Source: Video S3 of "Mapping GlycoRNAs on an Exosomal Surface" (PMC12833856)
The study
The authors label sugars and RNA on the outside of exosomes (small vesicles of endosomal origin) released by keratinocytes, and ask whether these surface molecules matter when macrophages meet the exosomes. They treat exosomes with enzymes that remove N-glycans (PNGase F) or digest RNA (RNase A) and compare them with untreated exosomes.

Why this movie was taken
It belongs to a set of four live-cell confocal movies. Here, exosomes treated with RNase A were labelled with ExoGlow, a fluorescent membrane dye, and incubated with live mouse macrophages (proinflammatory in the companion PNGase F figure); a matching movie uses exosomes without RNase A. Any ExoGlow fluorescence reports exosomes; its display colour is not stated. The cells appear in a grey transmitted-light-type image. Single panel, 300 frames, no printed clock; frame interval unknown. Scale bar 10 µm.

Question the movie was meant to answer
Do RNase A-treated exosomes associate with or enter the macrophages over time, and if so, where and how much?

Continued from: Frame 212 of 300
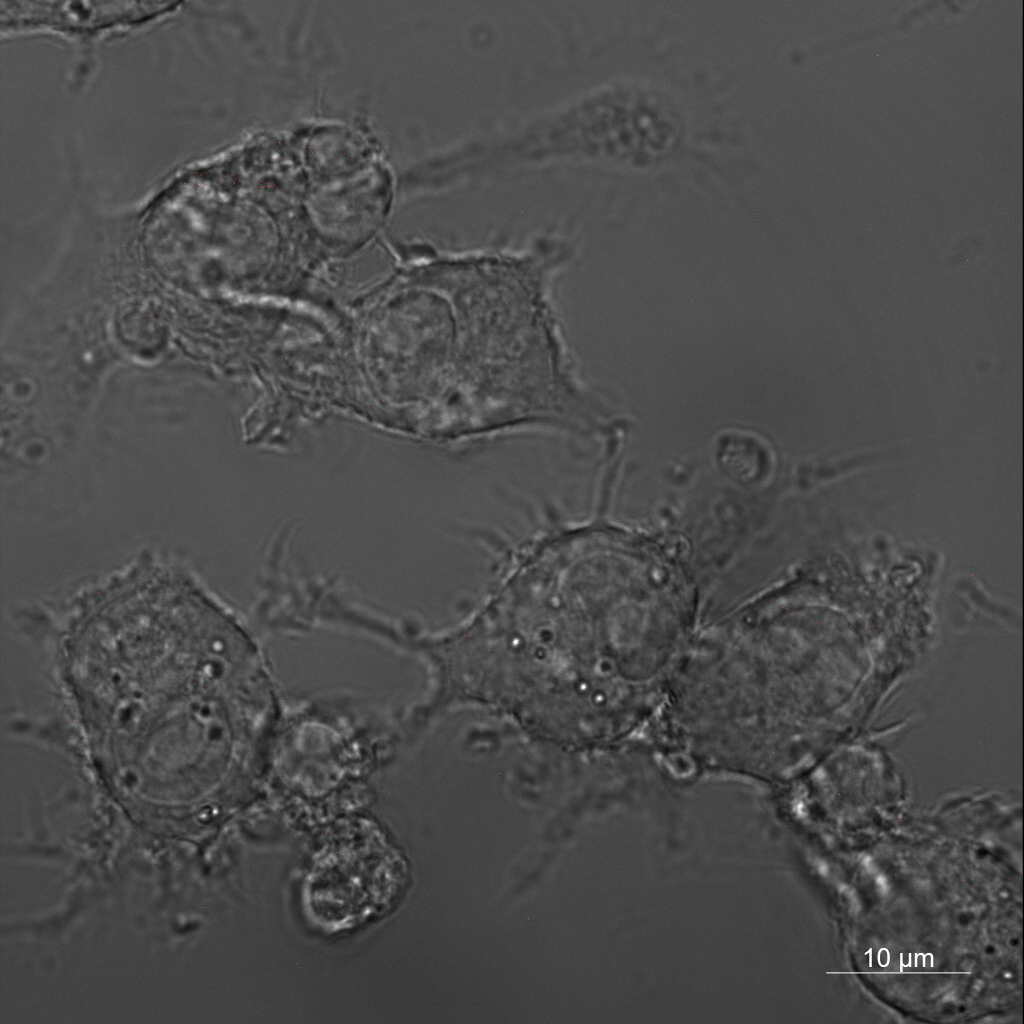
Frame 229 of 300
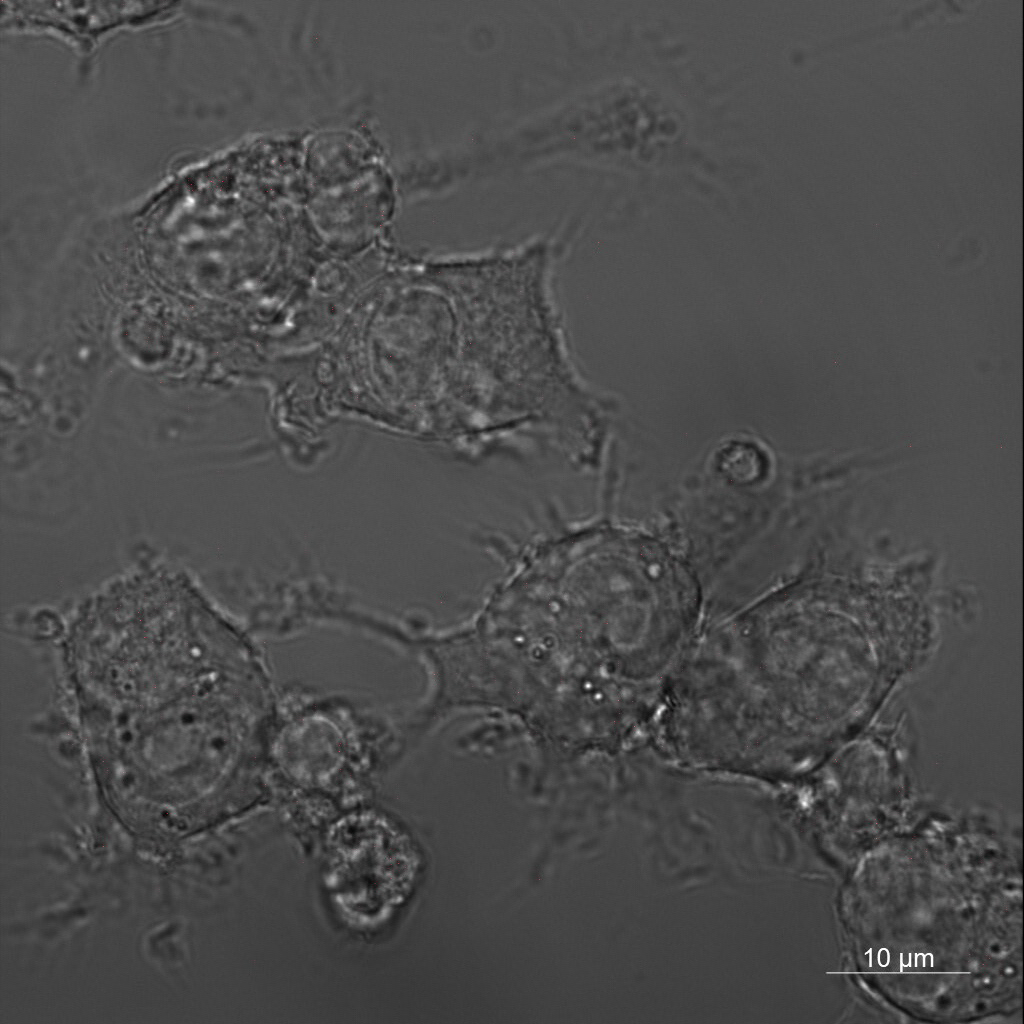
The macrophages collapse several raised folds back into their surfaces, and one of them gives up a sheet at a cell-cell contact. The scale-bar macrophage flattens the bright folds along its edge facing the central pair, then draws in the membrane there, leaving a smooth rounded margin and a thinner connection to the bright junction. Loss of actin support plus cortical tension probably drives this. The long fold along the upper pair's junction shortens early and breaks into bright fragments, while folds multiply over the uppermost nucleus.

The ring at the central pair's junction dissolves into lacy membrane within a few frames, so it was probably curled membrane rather than the macropinosome I proposed. The rounded profile behind that pair persists and becomes sharper, but a bleb or curled tip remains possible. The link to the left central macrophage comes apart late: its spike stays upright while the partner's corner crumples and pulls away from the tip, so the contact was adhesive at most, not a stable bridge.

ExoGlow's compact focus in the uppermost cell drops to less than half its brightness early in the interval but is not lost, probably as that spot moves slightly out of focus. No folds and no persisting profile are enriched; capture of RNase A-treated exosomes is still not shown.

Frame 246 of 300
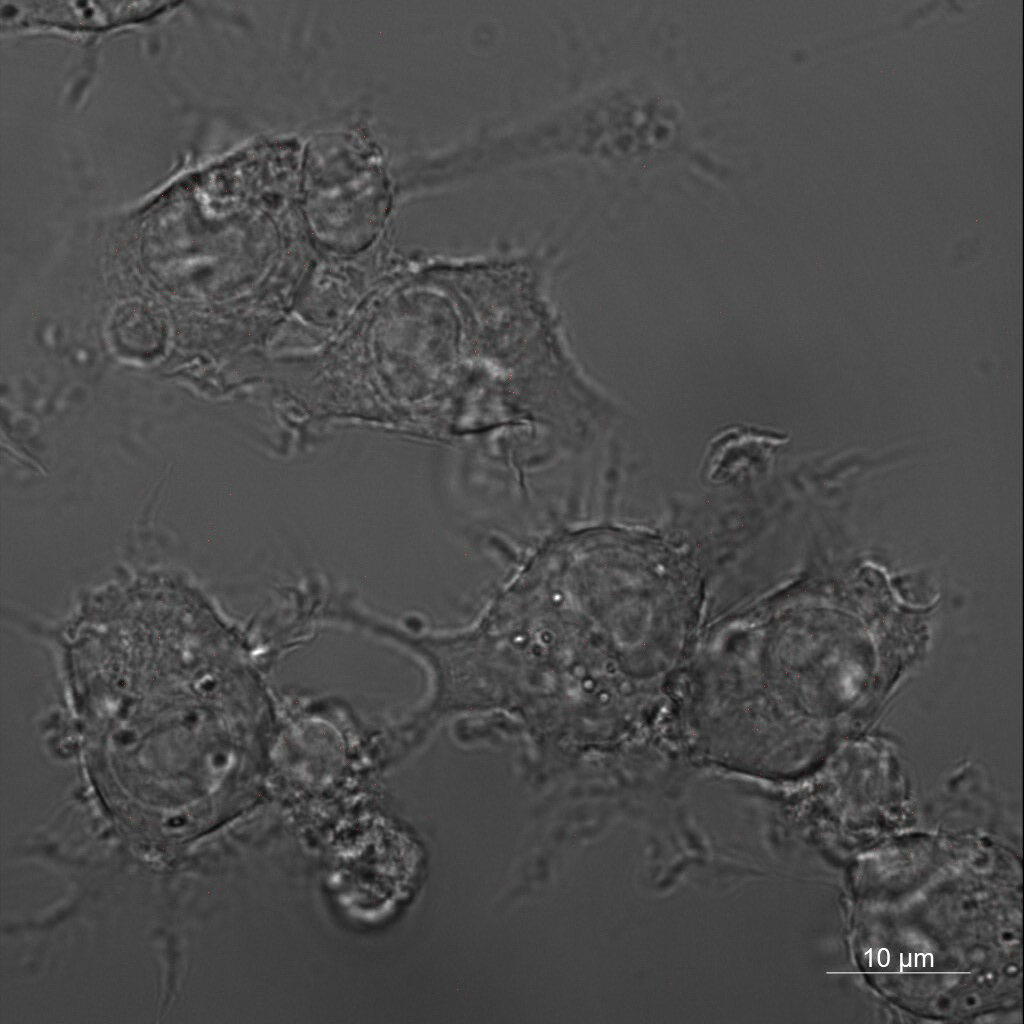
The macrophages reopen curled membrane while raising fresh ruffles, so several closed-looking shapes prove reversible. The rounded profile behind the central pair holds as a ring at first, then opens around mid-interval into a crescent-shaped fold that lasts to the end. It was therefore probably curled membrane, not the macropinosome candidate I proposed.

The right-hand central cell quickly raises a thin arched fold at its outer upper margin, which then bends into an S, while bright arcs appear beside and over its nucleus. Broad folds spread over the scale-bar macrophage only at the end. Local actin bursts probably drive both. The upper pair's lower cell pushes a blurred fan from its lower margin that gives way to a rounded, out-of-focus projection and a thin spike. Its trailing corner withdraws well away from the left central macrophage's spike, so the link has not re-formed.

ExoGlow is spread thinly through the right-hand central cytoplasm, and the uppermost cell's compact focus recovers part of its brightness. Neither the folds nor the reopened ring are marked. The signal returning at the same place suggests one lasting perinuclear source, not new arrivals; capture of RNase A-treated exosomes is still not shown.

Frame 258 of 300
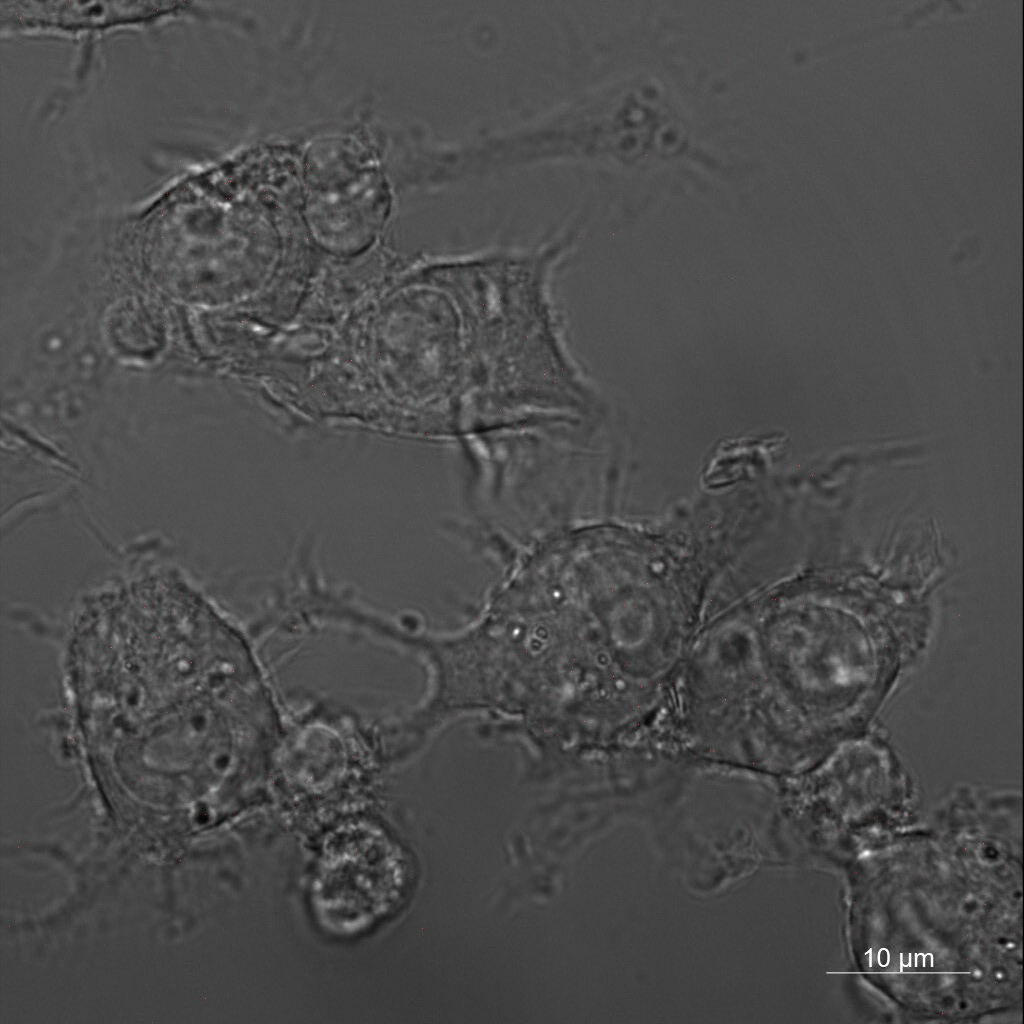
The macrophages sweep free membrane sideways and fold it back, while dorsal ruffles relax elsewhere. In the upper pair's lower cell, the thin spike lengthens over the first few frames, swings outward as a curved line, then lies back against the lower margin as parallel ridges. The spike was therefore more likely the edge of a thin sheet than the discrete projection I described. Its rounded out-of-focus neighbour becomes blurred upright folds, probably as actin support shifts locally.

The right-hand central cell shows the most vacuole-like body yet. The bright arc between its junction and nucleus shrinks away, leaving a dark, round profile about 2 µm across that holds to the end. A macropinosome seen out of focus would fit, but so would a raised bleb, because no closure is resolved. The cell's S-shaped fold breaks into fine spikes by mid-interval, and the crescent behind the central pair spreads into a faint lobed sheet. Folds clear over the uppermost nucleus, exposing nucleoli, before a bright fold rises beside the basal lobe. The vesicle-like cluster on that cell's long process loosens into fewer, clearer rings, through rearrangement, fusion or a focus change.

ExoGlow's compact focus in the uppermost cell brightens again at its usual site, while the dark profile, the rings and the sweeping sheet stay unmarked. Capture of RNase A-treated exosomes is still not shown.

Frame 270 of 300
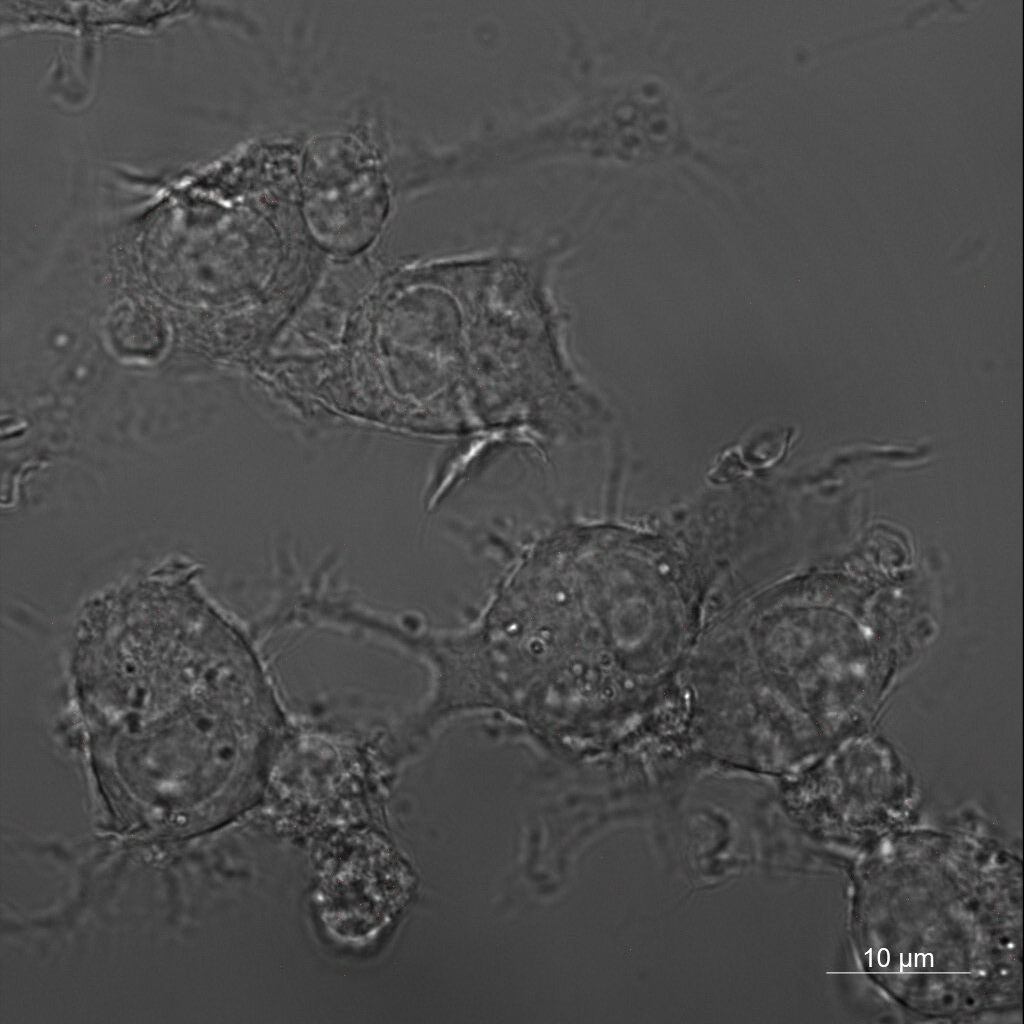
The macrophages turn loose membrane into stiff-looking folds while vesicles reposition inside them. In the upper pair's lower cell, the blurred upright folds draw together from mid-interval into a sharp, bright blade pointing away from the lower margin, probably a sheet gathered by actin and seen edge-on. Meanwhile the fold beside the uppermost cell's basal lobe relaxes away. The right-hand central cell merges its fine spikes into a thin rounded loop within a few frames, then curls it smaller; given earlier reopenings, this need not be a macropinosome. Its dark, round profile fades by the end, so it shrank, moved or left the focal plane.

In the macrophage touching the small refractile cell, a vesicle below the nucleus turns from dark to bright and then resolves into small rings, so it probably moved through the focal plane. The refractile cell itself becomes lumpier and loses some of its rounded halo, which weakens simple detachment.

ExoGlow over that granular refractile cell about doubles as its interior comes back into view. It was brighter still earlier in the movie, so a focus shift explains this better than fresh capture. The uppermost cell keeps its compact focus. Capture of RNase A-treated exosomes is still not shown.

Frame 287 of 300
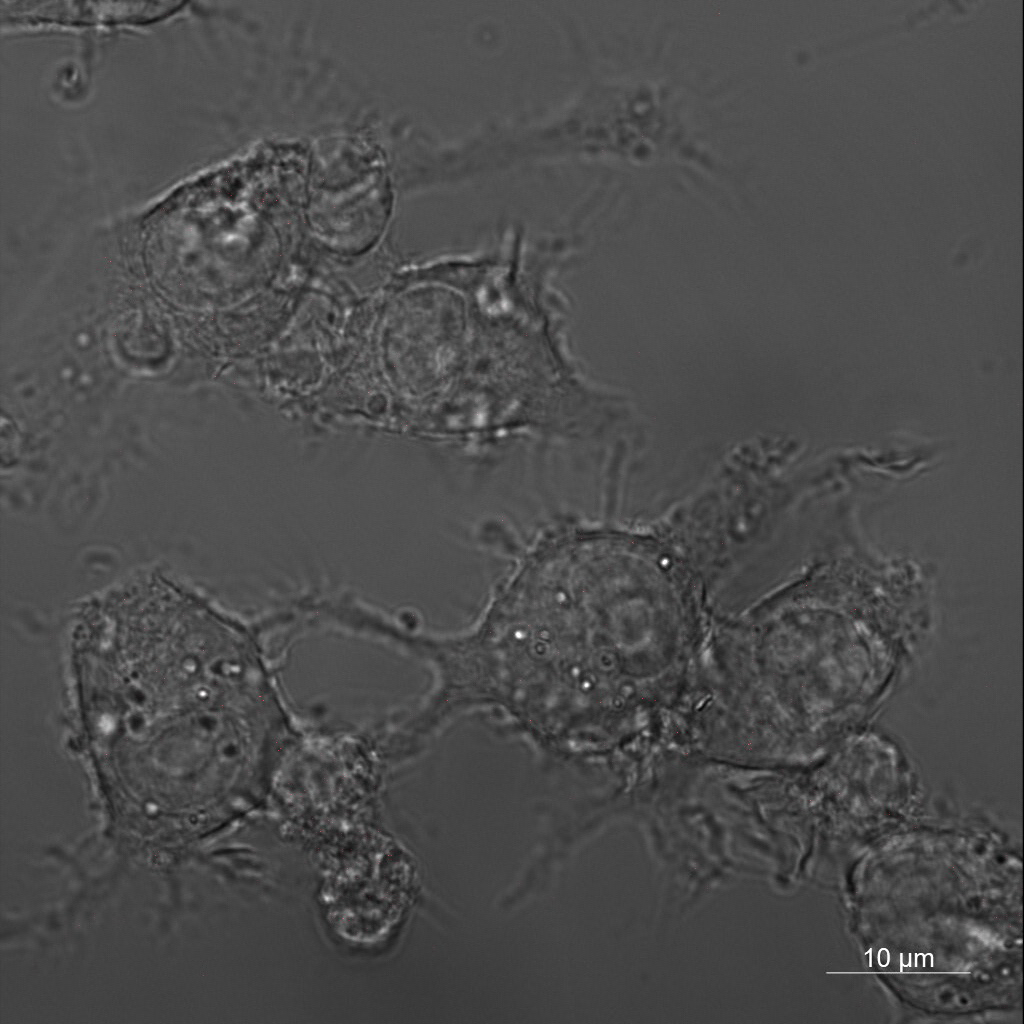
The macrophages pull raised membrane back onto one side of the cell while building it on another. The upper pair's lower cell shortens its sharp blade within the first few frames, leaving bright crumpled folds along the lower margin. Meanwhile folds gather at its opposite margin, where an upright spike appears near the end. The uppermost cell loses its upper-left spikes just as quickly, with bright folds remaining over the nucleus. Loss of actin support plus cortical tension probably drives these retractions.

The right-hand central cell's rounded loop crumples into a lacy margin, so it was probably not a sealed macropinosome. Below that cell, a thin sheet steadily extends and gathers into several curved ridges. Vesicles brighten in the left central and refractile-cell-contacting macrophages together, which suggests a slight focus shift as much as transport.

ExoGlow over the granular refractile cell roughly doubles again, in keeping with that focus shift bringing its interior into the plane. The uppermost cell's compact focus persists but is somewhat dimmer. No new fold or vesicle is marked; capture of RNase A-treated exosomes is still not shown.

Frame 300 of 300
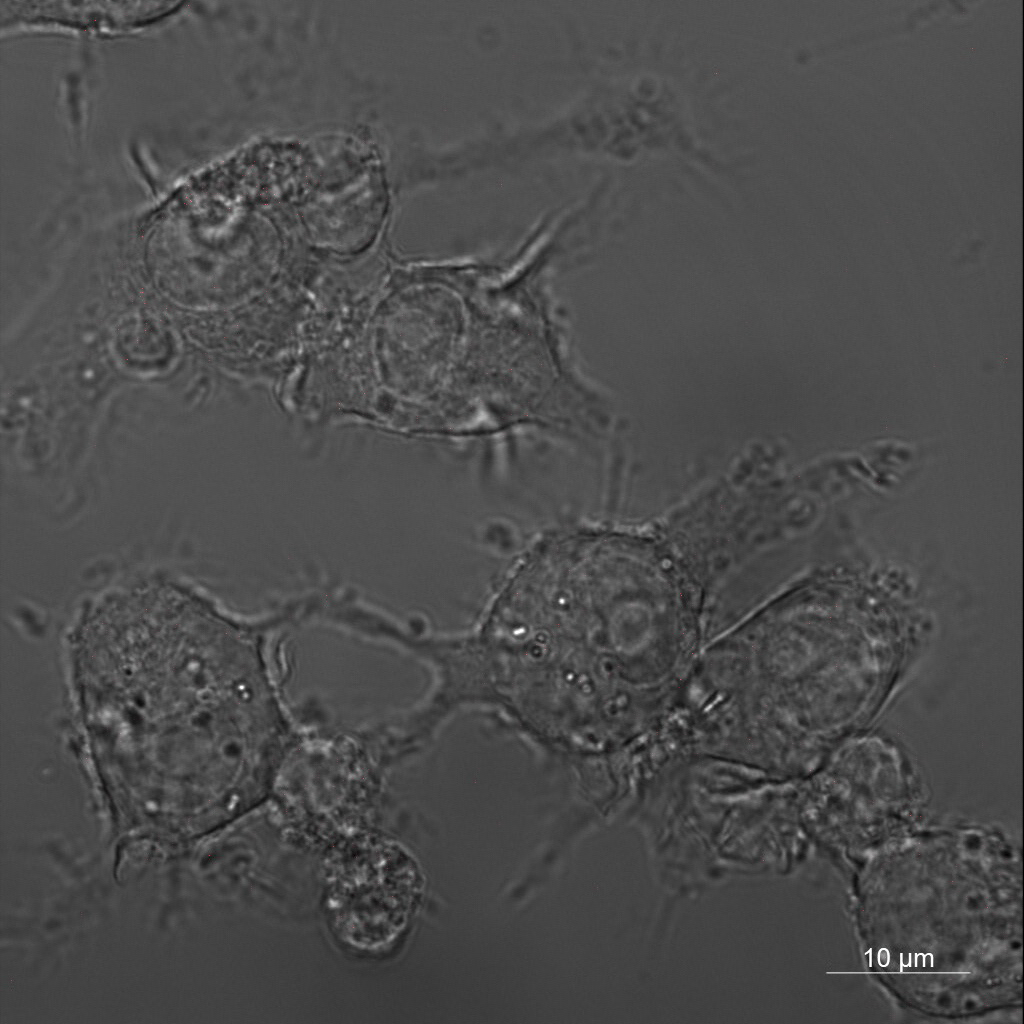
The macrophages are still ruffling as the movie ends, so a lack of membrane activity does not explain the weak ExoGlow signal. At the upper pair's junction, a thin lobed sheet crumples by mid-interval, then condenses into short bright folds, probably as actin support is lost. The lower cell's upright spike tilts outward and steadily lengthens into a blade, and the uppermost cell raises a new spike at its upper-left corner. The right-hand central cell pulls its margin beside its neighbour into a straight edge, probably under cortical tension, as its dorsal folds fade. The scale-bar macrophage also clears its folds.

ExoGlow ends with one lasting compact focus at the uppermost cell's nuclear margin, a weak haze over other cells and no rim. Slight endosomal uptake or an autofluorescent lysosome would both fit that focus. Robust capture of RNase A-treated exosomes is never seen. In the paper's matching movie without RNase A, cell margins become outlined by ExoGlow as signal over the cells rises more than twentyfold. The contrast fits an RNA-dependent step, but signal in cell-free areas also rises there and not here, so unequal dose or labelling could look the same.

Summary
Macrophages explore their surroundings with actin-driven sheets and filopodia, and some ruffles can close into fluid-filled macropinosomes. Exosomes may enter that way or by receptor-mediated endocytosis. The frame interval is not given, so times are frame numbers; a sister movie's clock runs at 6 s per frame, which, if shared, would make this about 30 min.

The macrophages stayed anchored and ruffled throughout without consistent net spreading. The uppermost cell built, collapsed and re-spread a fold (frames 42-85), and its flank rounded into a lobe (140-153). Folds also appeared over cell bodies, including the right-hand central nucleus (107-140). The upper pair's lower cell changed from rounded to angular and touched the left central cell from about frame 209, but the contact came apart by about 229. A closed-looking profile behind the central pair lasted past frame 229, then reopened by 246. Local actin assembly and cortical tension probably drove these cycles; neither was labelled.

ExoGlow was weak but cell-associated from frame 1. It fell by about 40% by frames 131-150, mostly over the scale-bar macrophage and the uppermost cell's basal lobe, then partly recovered. Bleaching, focus or dye loss could explain the fall. One compact focus appeared at the uppermost cell's nuclear margin around frame 131 and lasted to the end, dimmer around 211-240.

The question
Largely, for this field: no robust association or entry of RNase A-treated exosomes is seen. No cell gains a rim, and total signal ends below its start. The best uptake candidate is the uppermost cell's compact focus, but much of the faint light was present at the start, so autofluorescence is plausible; in microglia, lysosomal autofluorescence can be mistaken for engulfed material (PMC10624656). Surface and internal signal cannot be separated in one plane.

The matching movie without RNase A behaves differently: ExoGlow rises from about frame 40, outlines cell margins by frame 100, and increases more than twentyfold over the cells. This supports RNA-dependent association, mainly at the surface. However, each condition is one movie, and light in cell-free areas also rises about thirtyfold there but not here. Fewer labelled exosomes, less dye or later addition could therefore look the same. Membrane dyes can also reach cells without vesicles (PMC5699187). Matched particle counts, a dye-only control and pre-addition frames are needed.

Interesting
First, the uppermost cell's compact focus, about a micrometre across, stays beside the nucleus while nearby membrane keeps moving. It could be an endosome holding exosome dye or an autofluorescent lysosome. Its persistence is clear; its identity is not. Test with a lysosome marker, a second emission channel and unlabelled exosomes.

Second, closed-looking ruffles often reopened or crumpled (frames 63-107, 229-246). In other macrophages, blocking PI3-kinase lets ruffles round up but then collapse back without sealing (PMC8355319), so many apparent macropinosomes here may be curled membrane. A dark, round profile in the right-hand central cell (about 244-266) is the best remaining candidate, but carried no ExoGlow focus. Test with fluorescent dextran, a membrane marker and fast z-stacks.

Third, the left central macrophage keeps an arched, process-based connection toward its left-hand neighbour through frame 300, while a nearby contact fails within about 20 frames. The lasting connection may be better supported by cytoskeleton; continuity is not shown. Test with actin and tubulin labels, and photobleaching of a cytoplasmic dye.

Fourth, the small granular, refractile cell stays beside its macrophage neighbour throughout, and its ExoGlow rises and falls with how sharply its interior is in focus. It could be dying and tethered, or a live rounded cell; no engulfment is seen. Test with annexin V, a viability dye and longer imaging.

